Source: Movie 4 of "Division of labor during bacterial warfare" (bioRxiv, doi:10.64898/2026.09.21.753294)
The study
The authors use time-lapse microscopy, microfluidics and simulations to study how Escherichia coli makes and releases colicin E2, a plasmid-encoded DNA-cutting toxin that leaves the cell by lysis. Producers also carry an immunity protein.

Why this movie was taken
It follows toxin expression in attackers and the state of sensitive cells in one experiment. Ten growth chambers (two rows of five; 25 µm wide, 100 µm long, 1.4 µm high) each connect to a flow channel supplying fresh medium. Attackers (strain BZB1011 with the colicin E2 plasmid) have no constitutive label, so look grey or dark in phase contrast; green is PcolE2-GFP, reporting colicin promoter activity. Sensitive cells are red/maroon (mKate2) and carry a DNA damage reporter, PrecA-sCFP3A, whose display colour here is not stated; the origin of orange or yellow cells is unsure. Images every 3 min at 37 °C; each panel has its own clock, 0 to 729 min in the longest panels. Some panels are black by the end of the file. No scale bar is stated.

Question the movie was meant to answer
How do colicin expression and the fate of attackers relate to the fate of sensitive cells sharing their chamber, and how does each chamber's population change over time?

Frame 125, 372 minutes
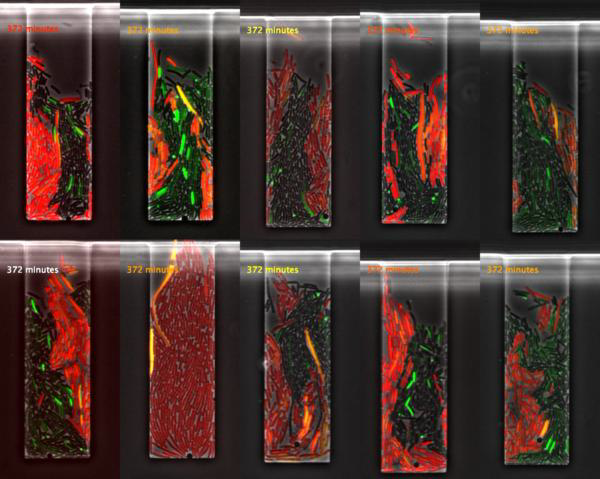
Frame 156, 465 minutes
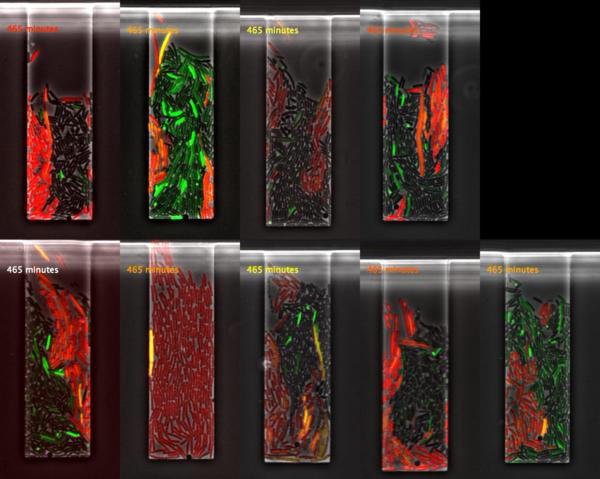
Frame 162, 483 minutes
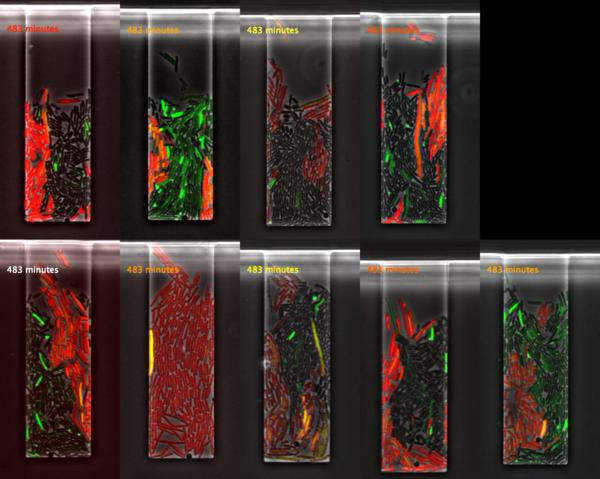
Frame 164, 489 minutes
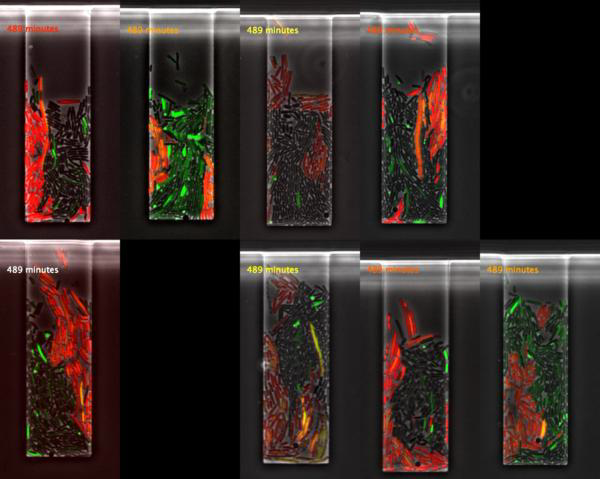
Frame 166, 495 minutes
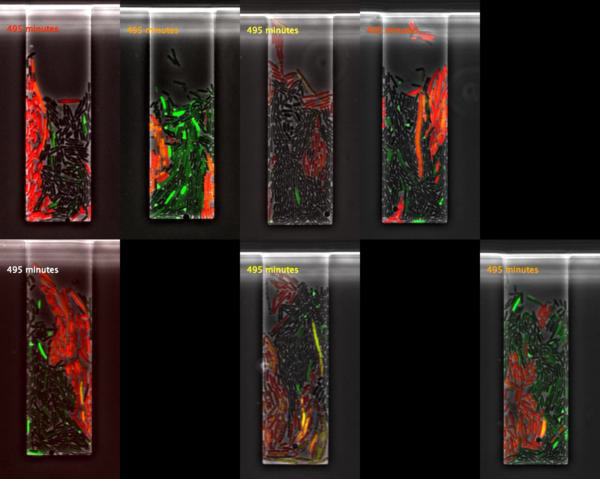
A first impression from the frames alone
PcolE2 bursts fall in the same window (about 405-441 min) in four separate chambers. Seen: the second upper wave starts climbing from about 405 min. About ten fourth-lower attackers light up at 411-420, fourth-upper attackers are bright by 435 and many fifth-lower attackers by 441. Looser clusters recur at about 504-534 min (third lower, lower-left, fifth lower) and near 567 min (third and fourth upper). Established: toxin released inside one dead-end chamber should mainly act locally, because fresh medium washes the mouth. Inference: a cue shared through the channel (washed-out colicin, a medium or temperature fluctuation, or light dose) may synchronise producers, so not all induction would be local autoinduction. Chance overlap of frequent bursts, or panels not recorded in parallel, is a real alternative.

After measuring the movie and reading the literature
Toxin bursts in separate chambers not detectably synchronised
Toxin-promoter activity rises in four separate bacterial chambers within about half an hour, but such overlap is what chance gives when bursts are this frequent, so this movie shows no sign of a strong signal shared between chambers.

When a colicin E2 producer lyses in a dead-end chamber, its toxin can raise colicin expression in neighbours. The first reader asked whether such bursts also line up between chambers, implying a cue carried by the shared channel.

Limits first. Absolute acquisition times and flow order are not given, there is no attacker-only chamber to compare, and my test misses weak cues.

The rises are real: green-cell area climbs in 4 of 4 named chambers around 405-441 min, most clearly as a discrete pulse in the fourth lower. But they are not one event. Only 1 of 4 peaks in the window; the others peak at 444, 465 and 468 min, while two unnamed chambers do peak there. Counting new activations, 3 of 9 attacker chambers reach the 90th percentile of their own history.

The requested test is negative. Against independently time-shifted traces, 0 of 21 detrended variants gave a positive correlation (p 0.49-0.85), and every shifted set had at least four chambers peaking within one 36-min window. Flow lags do not help. Two earlier results pointed the other way: undetrended activations, p 0.0096, and the four hand-picked chambers, p 0.035. The first disappears with detrending. The second is selection: 80 of 80 shifted sets contain a quartet at least as well aligned.

The test can see a strong cue. It flagged 24 of 30 spike-ins of five activations per chamber and 0 of 30 shuffles without one, but only 8 of 30 at three. In Movie 6, under ciprofloxacin, correlation reaches 0.49-0.61 and synchrony is obvious by eye. In the mother-machine movies small correlations exist, but where significant they appear in the constitutive label too, so they are not promoter-specific.

One chamber speaks to washed-out colicin. The second lower chamber contains only sensitive cells by then; orange, damage-like cells filled its upper half near 105 min, when a green producer was present, yet none appeared at 396-444 min apart from one persistent wall cell outside the measured area. That orange is PrecA is inferred, and this is one chamber. The source reports that toxin did not transfer between chambers (Fig 5E).

The source plots the second upper chamber's wave (Fig 6C) and describes recruitment as local; no cross-chamber timing appears in what I read. The nearest paper opened, PMC4353708, reports heterogeneous colicin E2 timing at low damage and synchrony at high.

I commit to chance overlap, about 90%. What triggers each burst is untested, and a weak shared cue is unsupported but not excluded.

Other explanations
Colicin carried through the channel (about 2%). For: colicin E2 autoinduces. Against: no coincidence or lagged correlation, and no visible response in 1 of 1 sensitive-only chamber, L2: orange fraction 0.0000 at 396-444 min against 0.0695 at 99-180 (seen). That orange reports PrecA is inferred; L2's place in the flow is unknown, and it is one chamber. The source says toxin did not transfer.

Weak medium, temperature or light cue (about 5%). Not excluded: cues below about five activations per chamber, or below 2 SD, would often be missed. No detrended full-set test supports it.

Illumination, focus or display artefact as cause of the rises (about 3%). Pillar background is essentially steady in the window; tint differs between panels, so tests are normalised per chamber. Small shared imaging or population drift does exist in Movies 1 and 2.

Panels taken at different real times: identical overlaid clocks argue against, but absolute times are not given, so this cannot be fully tested.

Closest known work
PMC4353708 (passages read), nearest: colicin E2 timing is heterogeneous at low mitomycin C and synchronised within 15 min at high dose. Same: unsynchronised unless a strong common DNA-damaging cue is applied, as in Movie 4 versus Movie 6. Differs: another drug, no chambers. Left as new here: only a bounded null on cross-chamber timing.
PMC7372221 (passages read): colicin E2 autoinduction and mass lysis at dense colony interfaces. Same: local toxin-driven coordination. Differs: colonies, no flow-separated chambers.
PMC5292716 (passages read): spontaneous colicin expression in randomly distributed hotspots. Differs: no chamber comparison.
PMC7055308 and PMC2994835: not opened, search openings only.

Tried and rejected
Undetrended activation correlation, p 0.0096 (8 chambers, 240-486 min): not kept, gone in detrended tests. My first draft wrongly called the named-four p 0.035 undetrended; it used detrended area. It is post-hoc and fails selection correction: best quartet p 0.36 and 0.60.
Detrended area tests on full sets in a check: r -0.043 to 0.048, p 0.16-0.76, so not all correlations are negative, but none is significant.
Detrending itself would remove slow common waves longer than roughly an hour or two; such waves are untested.
Within-chamber clustering as a positive control failed: 24-min variance/Poisson 0.34-1.72, 0 of 9 significant. My slow-rate model absorbs long waves, so this neither supports nor refutes the paper's recruitment claim.
Movie 1 GFP 0.035, against BFP 0.067; from frame 20, 0.020 against 0.017. Movie 2 lower row reporter 0.016, red 0.019, both p below 0.004; upper row 0.001, p 0.35.
L2 at 225-300 min still reads 0.0541 orange, largely one long filament by eye.

